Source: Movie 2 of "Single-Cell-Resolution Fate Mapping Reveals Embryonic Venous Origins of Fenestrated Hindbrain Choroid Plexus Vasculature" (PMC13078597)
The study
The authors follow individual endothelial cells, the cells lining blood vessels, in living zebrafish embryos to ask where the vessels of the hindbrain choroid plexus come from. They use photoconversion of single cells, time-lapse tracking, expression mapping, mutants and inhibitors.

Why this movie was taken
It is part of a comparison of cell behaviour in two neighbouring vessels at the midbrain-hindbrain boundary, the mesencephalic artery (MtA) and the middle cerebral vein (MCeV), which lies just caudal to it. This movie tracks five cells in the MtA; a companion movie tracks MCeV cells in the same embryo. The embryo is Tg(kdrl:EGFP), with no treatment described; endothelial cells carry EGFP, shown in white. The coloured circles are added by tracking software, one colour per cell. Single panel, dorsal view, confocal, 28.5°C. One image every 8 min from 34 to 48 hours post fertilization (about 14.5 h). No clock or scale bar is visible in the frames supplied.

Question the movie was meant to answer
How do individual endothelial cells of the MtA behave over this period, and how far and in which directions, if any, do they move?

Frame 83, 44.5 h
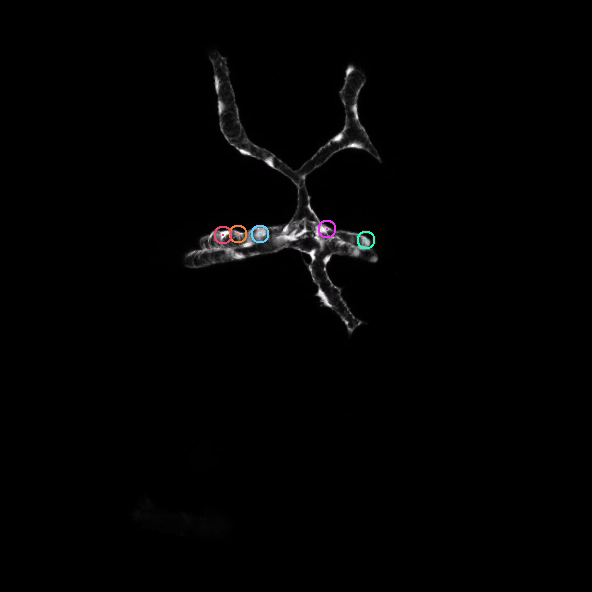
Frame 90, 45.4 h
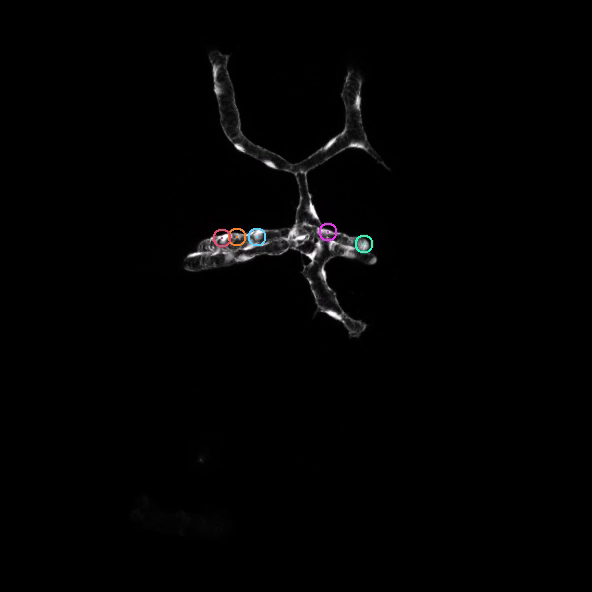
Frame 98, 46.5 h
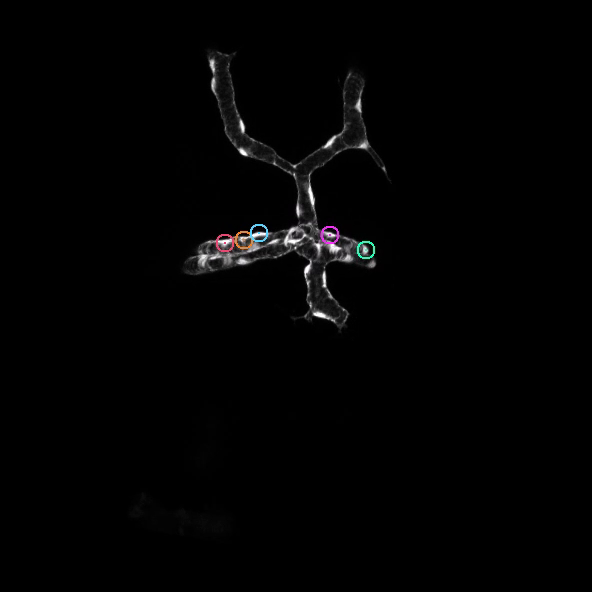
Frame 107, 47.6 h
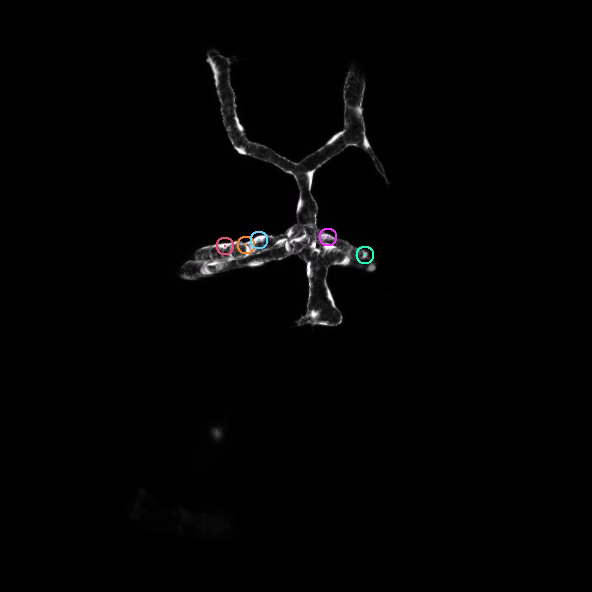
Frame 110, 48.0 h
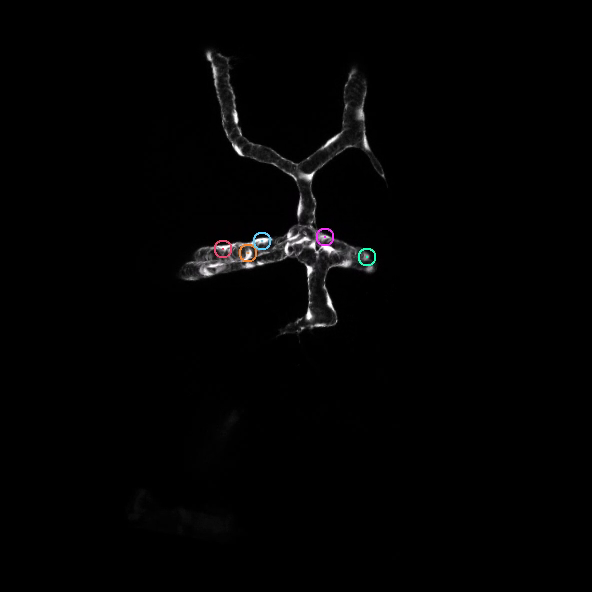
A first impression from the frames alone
The caudal sprout stops advancing at one rostrocaudal level and spreads sideways along it. Frames: the sprout's caudal limit stays at nearly the same level from about 45.2 to 48.0 h. Over that time its oblique tip becomes a broad, flat-ended foot, and a new process runs out laterally instead of further back. Inference: the tip has met a boundary or a band of local cue, and is turning along it rather than simply swapping direction at random. Earlier notes report the repolarization but not the constant level. The place could mark where this vessel changes path near future choroid plexus territory. The alternative is that the sprout continues deeper, outside the imaged volume or hidden by projection.

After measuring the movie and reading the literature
A growing brain vein turns at its tip
In one zebrafish embryo, the vein growing toward the hindbrain choroid plexus pulls back one slanting tip and sends a new one sideways from its other corner, so its rear edge seems to stop although the vessel behind keeps creeping backward; nothing shown identifies a barrier.

The cause of this event cannot be tested here: there are no z-stacks, no tissue label, and one embryo filmed at this stage. What follows is a description of one sprout, the early dorsal longitudinal vein, which grows from the middle cerebral vein toward the choroid plexus.

Much of the first reader's observation holds. The front advanced 10.8 px/h until frame 88, then stayed within rows 322-333 to the end. The tip broadened, and a process left the image-left corner at about 34 px/h sideways. A cell marked in Movie 1, the same recording, moved 24 px sideways while its row hardly changed; Fig. 4B draws this turn. These measurements favour turning along a level.

A stop is not the right word. Two movements cancel: the oblique tip retreats from row 342 to 324, while the end of the vessel body creeps caudally at 5.1 px/h both during and after the retreat. About half of that creep is the parent vein itself moving. The new process also drifts caudally, and a faint filopodium crosses the line at frame 109. I earlier read the last 48 min as renewed full-speed growth. Separating body from process shows the advance is mostly the process, so I withdraw that.

A level shared between embryos is contradicted by 2 of 2 others. Movie 3's sprout was already 100 px beyond its parent at 45 h and slowed near 170-180 px, against 52-68 px here, though its scale is unknown. In Fig. 8R, fixed at 48 hpf, the tip splits roughly 70 um from the parent against roughly 40 um here, both by eye. What does recur is the shape: Movie 3 and Fig. 8S both show a tip with processes to either side.

The best description is tip reorientation, with one protrusion withdrawn and another promoted (about 75%). It may be an early form of the ordinary branching toward the posterior cerebral veins, which Bill et al. placed at a hypothesised decision point near 50 h. Tip cells that extend and retract before heading to target are known in zebrafish hindbrain capillaries. What remains new is a single filmed tip retreat and corner switch, earlier and closer to the parent vein. Whether a local cue causes it is open. A boundary in this embryo alone, or descent in depth, is less likely but not excluded.

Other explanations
1. Fixed boundary or cue band at this level (first reader), ~10%. For: front within 11 rows for 2.9 h; marked cell moves 24 px sideways at rows 312-316; process mostly sideways. Against: body end never stops, process and a filopodium pass the line; level shared by 0 of 2 independent embryos. In Movie 3 the tip is already 100 px beyond the MCeV at 45.0 hpf and slows near 170-180 px, versus 52-68 px here; Movie 3's pixel size is unknown, but normalised to fork-to-MCeV distance it is about 1.4 versus 0.5 (rough). In Fig. 8R (48 hpf, fixed) the DLV splits roughly 70 um from the MCeV (by eye) versus roughly 40 um here. A weak, temporary or embryo-specific cue is not excluded.
2. Start of the ordinary DLV branching toward the two PCeVs, i.e. Bill's 'decision point', ~20% and compatible with the description above. For: Fig. 8R/S shows one lateral and one caudal process at 48 hpf; Movie 3 splays likewise. Against: no second process persists here, the sprout is shorter, no PCeV is visible beside it.
3. Descent or concealment in projection, ~5% as main cause. Against: at gain 12 nothing continues beyond the end until f109. Not testable without z-stacks.
4. Tissue movement: contributes (bar moves ~9.7 px) but cannot make the flat end or new process.
5. Imaging stress, ~5%; no untreated control available. Body creep continues unchanged.

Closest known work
Nearest: PMC2528000 (Bill et al. 2008; passages opened). DLV sprouts from the MCeV at 40-48 hpf with a growth-cone-like tip, reaches 'a hypothesized decision point' (~50 hpf), then grows preferentially to one PCeV. Same: vessel, approximate time, idea that the path is chosen at a point. Left as new: one movie of an earlier tip retreat and switch of corner nearer the MCeV.
PMC7840183 (Parab et al. 2021; passages opened): DLV extends to the mCP and branches to join PCeVs by ~54 hpf; vegfab near the dorsal midline junction and in mCP cells. No pause in passages read.
PMC12702683 (passages opened): hindbrain capillary tip cells extend and retract in a non-directional phase, then move directionally depending on Cxcr4a/Cxcl12b. Same behaviour class; other vessel and stage.
PMC10229134 (passages opened): no pause found.
PMC6594931 (search abstract only): U-turns and tip overtaking in vitro.

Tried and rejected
My own first claim that the front resumed at pre-pause speed: separating body from process showed 5.1 px/h body creep before and after f104, so it is withdrawn. Morphological-opening front metric broke the thin sprout and failed. Movie 3 front values in a check disagree with the images and are unused; a refit of Movie 3 tip slope in a check crashed, so I give only a check positions. Threshold 40 in a check crashed on mask choice; a check repeats at 12, 20, 30, 45. At threshold 45 the dim process is partly missed, so its left edge is unreliable there. Movie 3 crotch detection fails in middle frames; only first/last ratios used. The filopodium at row ~365 passes the threshold in one frame (f109; f110 gives 343) although both images show a faint line. Apparent global drift is regional. Lower-left dim structure: identity undetermined.

